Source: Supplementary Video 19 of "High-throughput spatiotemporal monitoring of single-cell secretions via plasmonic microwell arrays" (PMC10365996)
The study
The authors place single cells in open-top PDMS microwells on a gold nanohole chip. Near-infrared light (850 nm LED) passing through the chip gives both an optical image of the cell and a label-free signal from material binding to the gold around it.

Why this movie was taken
It is part of a comparison of cell-death types in human K562 leukaemia cells. This cell was treated with 10 µM shikonin, used to trigger necroptosis, on a chip with no receptors attached. This is the optical view only; the release map is a separate video. Greyscale is transmitted light, with no fluorescent marker. The yellow line is the cell boundary drawn by the machine-learning tracking; the large circle is the microwell. Imaging was every 2 min with a 20x objective. The printed clock runs from 0 to 234 min; the full experiment lasted 18 h, and what the clock's zero corresponds to is not stated. No scale bar; the standard wells are 200 µm across, but a 100 µm design also exists and which is shown is not stated.

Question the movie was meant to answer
How do the shape, size and appearance of a single shikonin-treated cell change over time, and when?

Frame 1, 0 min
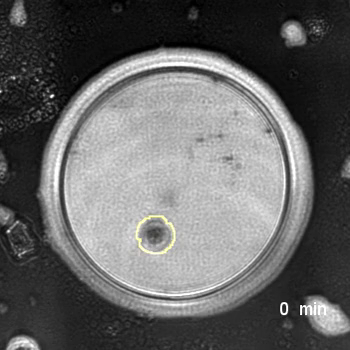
The system is one human K562 leukaemia cell, alone in a microwell and exposed to shikonin. K562 cells grow in suspension and do not normally spread on a surface, so the rounded form here is their ordinary shape, not a sign of injury. A living cell holds its volume by pumping out the sodium that leaks in, while its cortical actin supports the plasma membrane.

In other work, shikonin, a reactive naphthoquinone, raises oxidative stress and can trigger RIPK1–RIPK3 signalling. RIPK3 then phosphorylates MLKL, which permeabilises the plasma membrane; water follows the ions in, and the cell swells and spills its contents. Apoptosis would instead be expected to shrink and bleb the cell. The movie tests which course this cell takes, and when, though shape alone cannot identify the pathway.

For now the cell looks whole: it is nearly circular, with a dense centre, a paler rim and no visible blebs. Its outline spans about one-sixth of the well, or roughly 17 µm if the well is 100 µm, plausible for K562; a 200 µm well would imply an unusually large cell. Because the clock's zero is undefined and no viability dye is present, early drug effects cannot be excluded.

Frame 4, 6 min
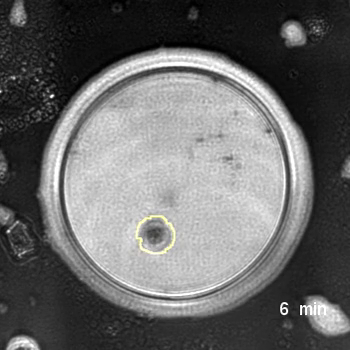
The cell is holding its volume and shape: over these 6 min its diameter, dense centre and paler rim stay the same, and it neither blebs nor moves. The small notches in the traced boundary are within tracking error, so they are not early blebs.

A steady volume suggests that ion pumping still balances the leak and that no large membrane pores have opened, since water would then be expected to swell the cell within minutes. It does not show that shikonin is inactive. In other work, oxidative stress and the assembly of RIPK1–RIPK3 complexes come before membrane failure, often by an hour or more, and neither need change the cell's outline. This cell may be in such a silent phase, or not yet responding; transmitted light cannot tell these apart.

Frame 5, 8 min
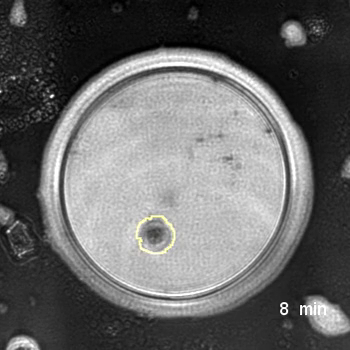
The cell does not visibly change between 6 and 8 min: it stays round, keeps its diameter and its position in the well, and its dense centre and paler rim look the same, with no bleb or swelling. The membrane therefore still seems to hold its osmotic balance, and the silent phase or lack of response described earlier remains the best reading. Two more minutes is too short to favour either one, since in other work the signalling that leads to necroptosis usually takes much longer to reach the membrane. A small leak, too slight to alter cell volume, would also go unseen in this view.

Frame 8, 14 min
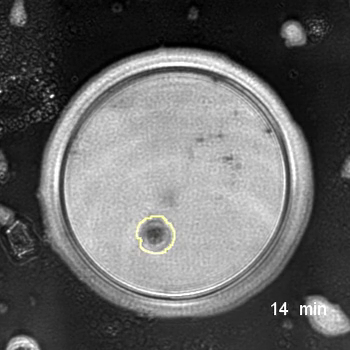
The cell is still keeping its volume and shape at 14 min: its diameter, dense centre and paler rim match those at 8 min, and it has not shifted in the well. Neither the swelling expected of an opened membrane nor the shrinkage expected of apoptosis has begun to a visible degree.

The smooth outline adds a little about the cortex. In other cells, a single bleb swells and retracts within a minute or two, so an isolated one could fall between images taken every 2 min, but sustained blebbing should have been caught in some of them. The actin cortex therefore probably remains attached to the membrane and under steady tension. Shikonin may already be acting on redox balance or on RIPK1–RIPK3 signalling, but nothing in this view shows it.

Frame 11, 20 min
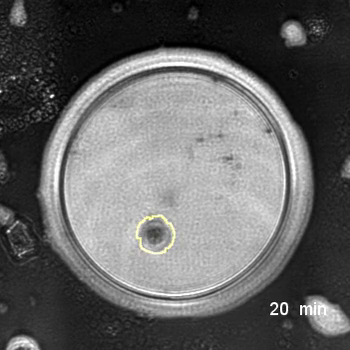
The cell is still in its quiet state: from 14 to 20 min its diameter, dense centre and paler rim stay the same, and it neither blebs nor moves. The slight change in the traced boundary along one edge has no matching change in the cell body, so it is not a bleb.

The unchanged width limits swelling only roughly. For a sphere, a 3% change in diameter, about what the tracing can resolve, would be a volume change of nearly 10%, so slow ion and water entry below that could pass unnoticed. The dense centre has not visibly faded or condensed, which gives no sign of large-scale loss of contents or nuclear collapse. The earlier notes leaned too firmly on working ion pumps: a cell that had already failed and settled could also look this still, although a living cell before membrane failure remains more likely.

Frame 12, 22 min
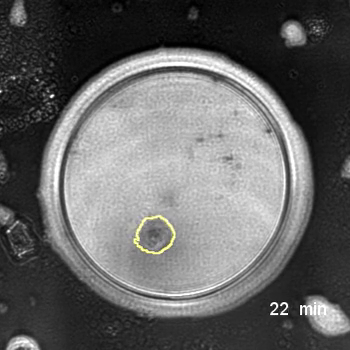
The cell has probably lost its membrane barrier and begun spilling its contents, all within 2 min. Its dense centre has faded and its paler rim has largely gone, as expected when proteins and other solutes escape and the interior comes closer to the medium in refractive index. A diffuse shadow, wider than the cell, has appeared on the chip, mostly on one side. The well edge is still sharp, so a focus change is unlikely.

The shadow is probably released material bound to the gold, which can lower near-infrared transmission. Free proteins would disperse across the well within minutes, so its closeness suggests binding near the source or continuing release. The lopsided spread may mark the rupture site, or slight flow.

The diameter is nearly unchanged, so any swelling was small or fell between images. Sudden leakage without visible blebbing fits lytic death such as necroptosis, but does not prove MLKL acted. It also weakens my suggestion that the cell had already failed by 20 min.

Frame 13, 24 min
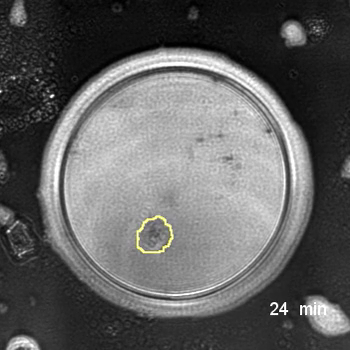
The cell is probably still emptying, or what it spilled is still landing on the gold: the dimming of the well floor, averaged over the well, roughly doubles between 22 and 24 min and now reaches the nearest wall. The shadow is broader and less one-sided, but it stays lopsided. Close to the cell, transmission is down about 29% on the side facing the near wall and 16% on the opposite side, against 25% and 8% at 22 min. A local outlet followed by diffusion would even it out in this way, yet slight flow, or the near wall holding solute back, could also leave it denser on that side. Small free proteins should cross this distance in tens of seconds to a few minutes, so the remaining gradient suggests capture by the gold, slower large complexes or continued release.

The cell body is more granular, as if soluble cytoplasm has left while the nucleus, organelles and cytoskeleton remain. Its outline is more angular and about 4% smaller in mean diameter than at 22 min, mostly across one axis; the cell may have shrunk slightly, or the tracing may have lost the pale rim. The cell has not regained contrast, which argues against a brief, repaired leak. It still shows no clear blebs or apoptotic fragments.

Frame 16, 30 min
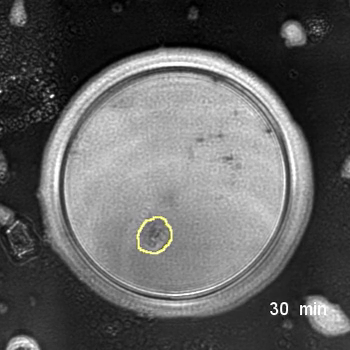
The cell has probably finished its fast collapse and now remains as a leaky remnant. The shadow around it gains only a few per cent more by 26 min and then holds its gradient, so nearly all of the visible release fell between 20 and 26 min. Freely dissolved proteins should have evened out since then, so material bound to the gold near its source now seems more likely than continuing release, although a slow leak could go unseen.

With the membrane open to proteins, little osmotic difference would remain to drive swelling. The material left is probably what cannot escape easily: nucleus, membranes and cytoskeleton. From 24 to 30 min this faint, granular body keeps its place, but the dark strands inside still rearrange slightly, as expected while a watery interior settles. The outline is smoother yet as narrow as at 24 min, about 7% less in mean diameter than at 20 min, so the corners were probably tracing error while the narrowing has lasted. It could be slight shrinkage or a tracing that no longer includes the pale rim. Still no blebs or apoptotic fragments have appeared.

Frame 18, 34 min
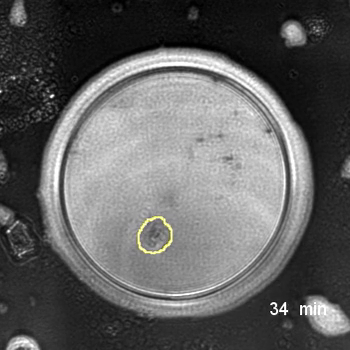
The remnant did not visibly change between 30 and 34 min: its faint, granular body keeps its diameter and place, the dark strands inside hold their arrangement, and the traced edge shifts only within tracking error. This stillness fits a cell that has already lost most of its soluble contents, leaving a nucleus and cytoskeleton stiff enough to keep the outline. It has neither regained contrast, as a resealed cell might, nor broken into apoptotic bodies.

The shadow also keeps its extent and gradient, now about 12 min after it appeared, which strengthens the case for material held on the gold over freely dissolved protein. A slow leak balanced by loss into the open medium could still look the same.

The still remnant says little about the route to lysis. MLKL pores would fit, but so would direct oxidative damage or energy failure, which shikonin might also cause; separating them would need a RIPK1 or MLKL inhibitor.

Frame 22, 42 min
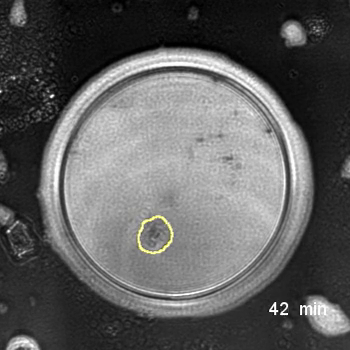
The lysed cell is still settling inside: from 34 to 42 min its faint, granular body keeps its size and place, but a small dark spot and a faint loop beside the main strand fade, while the main strand itself stays. The chip texture nearby is unchanged, so a focus shift is unlikely. Loosened organelles or membrane may be slipping away or flattening, but this view cannot identify them. The traced edge bulges slightly at different points from image to image, but the cell body does not follow, so this is tracking error and not late blebbing.

The shadow around it keeps its extent and gradient, now about 20 min after it appeared. This weakens the alternative of a slow leak balanced by loss into the medium, because a cell's pool of soluble protein is finite and such a leak should fade. Material held on the gold remains the better explanation.

The bulk of the strands has not dissolved or clumped, so any breakdown of chromatin or cytoskeleton is limited or too fine to see here. In other necrotic cells, nuclear fading often takes hours, so these 8 min do not exclude it.

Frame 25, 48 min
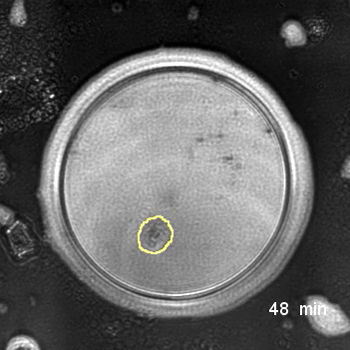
The lysed cell did not visibly change from 42 to 48 min: its faint, granular remnant keeps its size, place and internal strands. The shadow around it also holds its extent and gradient, about 26 min after it appeared, as expected if the released material stays bound to the gold.

The remnant has probably lost the ATP and soluble proteins that active movement or membrane repair would need, so only slow, passive breakdown would be left. Its stillness is weak evidence for this, though, and my 34 min note leaned on it too much: the cell was just as still before 22 min, when it looked whole. The better evidence for lysis is the sudden loss of contrast together with the shadow, neither of which has reversed.

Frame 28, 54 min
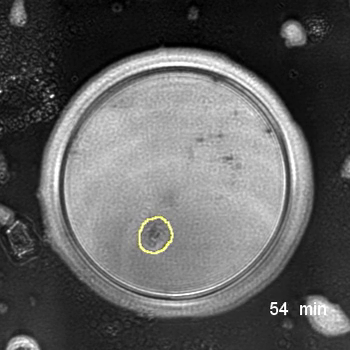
The lysed cell did not visibly change from 48 to 54 min: its faint, granular remnant keeps its size, place and internal strands, and the small shifts in the traced edge come and go without the cell body following. Neither late swelling nor fragmentation has begun.

The shadow around it also keeps its extent and gradient, now about 32 min after it appeared. The chip carries no receptors, so if this is bound material, it is probably held by non-specific adsorption. In other work, proteins on bare gold often spread and partly unfold, which makes them slow to leave, and that would preserve the pattern laid down during the burst. A steady shadow does not mean that every molecule stays put, because proteins can exchange on gold without changing the total. It also cannot show which molecules escaped, so it supports membrane rupture but not necroptosis in particular.

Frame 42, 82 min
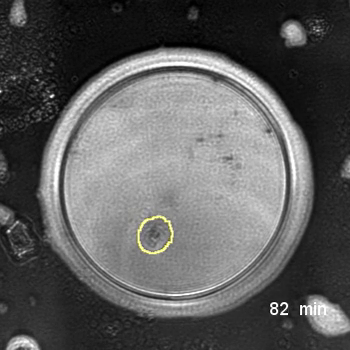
The lysed cell changes little over these 28 min, the longest interval so far. Its faint, granular remnant keeps its place and its main dark strands, while the fine pattern between them shifts slightly more than between neighbouring images, so slow internal settling probably continues. The traced outline widens by about 4% in area near 82 min, but the body beneath looks the same, so a faint edge traced differently is more likely than swelling. Loose organelles or debris in a watery, open cell should jiggle and drift over this time, so the strands are probably held, either in a connected network of nucleus and cytoskeleton or by sticking to the gold. If proteases and nucleases are degrading them, they have not yet loosened them enough to show clearly.

The shadow keeps its extent and gradient, now about an hour after it appeared. Free protein would cross the well in minutes, so retention on the gold is much better supported than continuing release. The main change in the cell therefore remains the abrupt one that began between 20 and 22 min. Seeing no shrinkage or fragmentation beforehand argues against late leakage from a typical apoptotic cell, although anything before the clock's zero is unknown.

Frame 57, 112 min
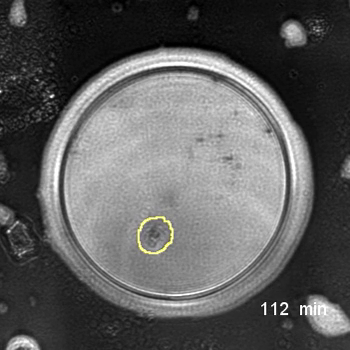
The lysed cell did not visibly change from 82 to 112 min: its faint, granular remnant keeps its size, place and dark internal strands, and the nicks in the traced edge come and go without the body following. About 90 min after the apparent rupture, breakdown by proteases and nucleases has still not visibly loosened it.

K562 cells do not normally attach to surfaces, so a remnant that never drifts is either in very still fluid or, perhaps, stuck to the gold by its own spilled protein. The same sticking could hold organelles in place.

The surrounding shadow also keeps its extent and gradient, as expected of adsorbed protein or membrane fragments. The small denser patch about one cell width away, toward the well centre, was there at 0 min with the same contrast, so it is a mark on the chip and not material from the burst.

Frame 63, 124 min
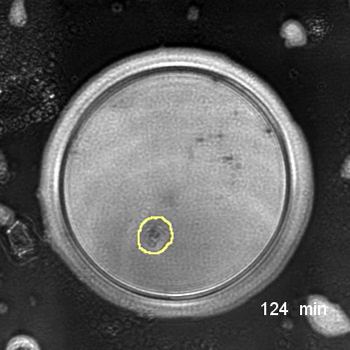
The lysed cell did not visibly change from 112 to 124 min: its faint, granular remnant keeps its size, place and dark internal strands, and the traced edge varies only as much as it does between neighbouring images. The surrounding shadow also persists, about 100 min after the apparent rupture, so the released material still seems to be held on the gold.

The remnant keeps its outline although osmotic pressure can probably no longer support it. In other work, cells stripped of their membranes and soluble proteins by mild detergent also keep their general form, because the nucleus and insoluble cytoskeleton remain. A similar scaffold probably persists here, although adhesion to the gold could also hold the edge in place. Continued stillness gives no further evidence about whether necroptosis or another lytic route opened the membrane.

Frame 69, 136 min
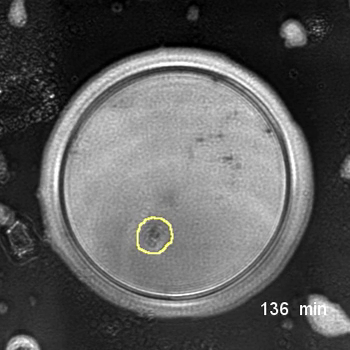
The lysed cell did not visibly change from 124 to 136 min. Its faint, granular remnant keeps its size, place and dark internal strands, and the notches and corners in the traced edge come and go without the body following. The surrounding shadow also persists, nearly 2 h after the apparent rupture.

The remnant's persistence partly reflects its isolation. In tissue, phagocytes would normally engulf such a corpse, but no other cell is visible in this well, so breakdown must depend on the cell's own enzymes and any in the medium. In other work, serum DNase I enters membrane-damaged cells and degrades their DNA within hours (PMC4047901); whether this medium contains serum is not stated. The unchanged strands show only that any such digestion has not yet produced visible loss, and they say nothing further about how the membrane opened.

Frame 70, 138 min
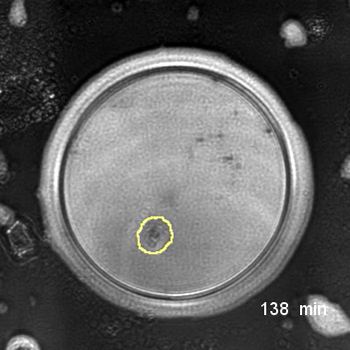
The lysed cell did not visibly change from 136 to 138 min: its faint, granular remnant keeps its size, place and dark internal strands, and the slight reshaping of the traced edge is not matched by the body. The surrounding shadow also persists.

An interval of the same length, 20 to 22 min, was enough for the cell to lose most of its contrast. The difference probably reflects what drives each stage. Once a membrane opens, stored ion gradients and concentrated soluble protein can run down within minutes, with no further input from the cell. What remains is largely insoluble, and enzymes must cut it apart before it can leave, which in other necrotic cells usually takes hours. Two quiet minutes are therefore expected, and they do not show whether such digestion is under way.

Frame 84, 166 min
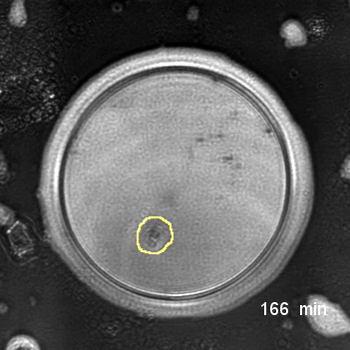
The lysed cell did not visibly change from 138 to 166 min: its faint, granular remnant keeps its size, place and dark internal strands, and the traced edge varies without the body following. The surrounding shadow also persists, nearly 2.5 h after the apparent rupture.

The cell therefore seems to have lost its contents in two unequal portions: a soluble part that left in minutes, and an insoluble part that has stayed put. In other necrotic cells, soluble alarm molecules such as ATP and HMGB1 escape once the membrane opens, while much of the chromatin stays behind until nucleases cut it. If that holds here, most of this cell's inflammatory signal would have gone out in the early burst. The view cannot identify those molecules, and small losses from the remnant since then could go unseen.

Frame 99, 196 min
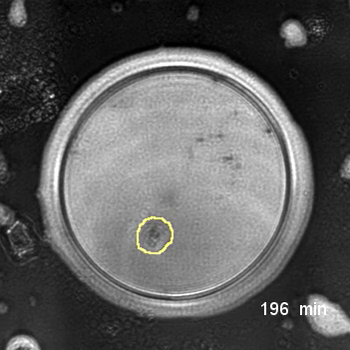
The lysed cell did not visibly change from 166 to 196 min: its faint, granular remnant keeps its size, place and dark internal strands, and the small corners in the traced edge come and go without the body following. The surrounding shadow also persists, nearly 3 h after the apparent rupture.

Self-digestion may be slow because the open membrane works against it. In other cells, many lysosomal proteases and nucleases work best in acid, whereas a ruptured cell equilibrates with near-neutral medium, and enzymes that escape are diluted. That would help the scaffold last, but nothing here measures pH or enzyme activity.

My 166 min description of two unequal portions went too far: loss of contrast shows that the interior became more like the medium, but it does not measure how much mass left and how much stayed.

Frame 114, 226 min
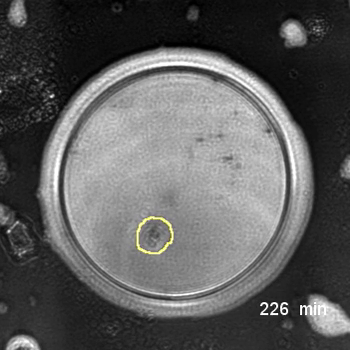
The lysed cell did not visibly change from 196 to 226 min: its faint, granular remnant keeps its size, place and dark internal strands. A small notch recurs in the traced edge on one side, but the body beneath it looks the same, so uncertain tracing of a faint edge is more likely than local breakdown. The surrounding shadow also persists, about 3.4 h after the apparent rupture.

The cell has not regained contrast in all this time, which supports irreversible membrane failure. In other work, ESCRT-III can shed membrane damaged by MLKL and delay death (PMC9622947), but probably only while the damage is limited and the cell still has ATP. Any such repair here either failed or was too subtle to see before 22 min. Resealing afterwards could not restore the lost cytoplasm, so unchanged contrast shows that the cell did not recover, but not that every hole stayed open.

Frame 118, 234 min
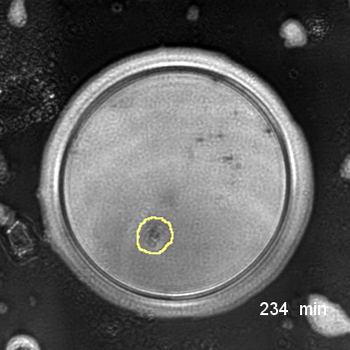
The lysed cell did not visibly change from 226 to 234 min: its faint, granular remnant keeps its size, place and dark internal strands, and the surrounding shadow persists. The notch at the traced edge fades by 234 min without the body beneath it changing, which supports the tracing explanation. Since about 60 min the shadow has become slightly more even: close to the cell, dimming away from the near wall has crept from about 16% to 19% while the wall side stays near 28%. Slow exchange of adsorbed protein or a trace of late release could do this, as could drift in the illumination.

The movie therefore ends with one main transition: 20 quiet minutes, an apparent rupture within 2 min with release complete by about 26 min, then a remnant that settles slightly inside over the first hour and stays stable. Such an abrupt loss suggests a threshold. In other work, phosphorylated MLKL must accumulate at the membrane past a threshold before it fails (PMC7305196), which could delay death and then make it sudden. A membrane weakened by oxidation could also give way suddenly, so timing and shape support lytic death but leave necroptosis unproven. The drug-to-rupture delay stays unknown. A second shikonin-treated cell in the same study ruptures at the same clock time, so the zero was probably set from the burst.

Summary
A living K562 cell holds its volume by pumping out ions, inside an intact membrane supported by cortical actin. In other work, 10 µM shikonin kills K562 cells within hours, largely through RIPK1–RIPK3–MLKL signalling that necrostatin-1 can partly block (PMC7521527). This cell stayed round, with a dense centre and pale rim, from 0 to 20 min. By 22 min its centre had faded, its rim had largely gone and a lopsided shadow had appeared beside it. The membrane had probably failed, releasing soluble contents. The shadow roughly doubled in total by 24 min, stopped growing by about 26 min and then persisted to 234 min, always densest toward the near wall, probably as material bound to the gold. The separate release map of this cell shows the same single burst. The cell remained a faint, granular remnant without visible blebs, fragmentation or recovery, perhaps nucleus and insoluble cytoskeleton. Its strands shifted slightly over the first hour, then held still. An apoptotic cell in the same study behaves differently: it blebs and breaks into lobes without casting a shadow.

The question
The movie answers the question clearly for appearance and clock time, but only partly for size. The intact-looking cell (0–20 min) loses most of its contrast between 20 and 22 min, then keeps much the same appearance to 234 min. It stays roughly round, with no sustained swelling or blebbing. Its traced diameter is about 6% smaller at 24 min, about 8% smaller from 32 to 78 min and about 5% smaller at the end, mostly across one axis. This may be slight shrinkage, or the tracing may lose the pale rim. Brief swelling between images cannot be excluded. The course supports lytic death but does not prove necroptosis. The 20 quiet minutes are not a drug delay: the clock's zero is undefined, and a second shikonin-treated cell in the study also ruptures between 20 and 22 min, so the zero was probably set from the burst.

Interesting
First, the shadow begins on the side facing the near wall at 22 min (about 25% dimming against 8% opposite) and is less one-sided, though still lopsided, at 24 min (29% against 16%). The membrane may have opened first at one site; confidence is low, since flow or confinement by the wall could contribute. Imaging every second with a membrane dye and tracer beads would separate these.

Second, the cell loses contrast without visible prior swelling. Failure may follow a threshold, such as MLKL accumulation (PMC7305196) or oxidative membrane damage. Confidence is high that the change is abrupt at this sampling, but low about its cause. Faster volume imaging with a viability dye, with and without RIPK1 inhibition or MLKL loss, would test this.

Third, the remnant keeps its main internal strands and place for about 3.5 h. An insoluble scaffold may resist digestion, or spilled protein may glue it to the gold. Confidence is high in persistence, low in mechanism. In the study's second shikonin-treated cell, the traced remnant shrinks after about 7 h, so slower breakdown may simply lie beyond this movie's end. DNA and actin labels, added DNase or protease, and a non-adhesive coating would distinguish these.

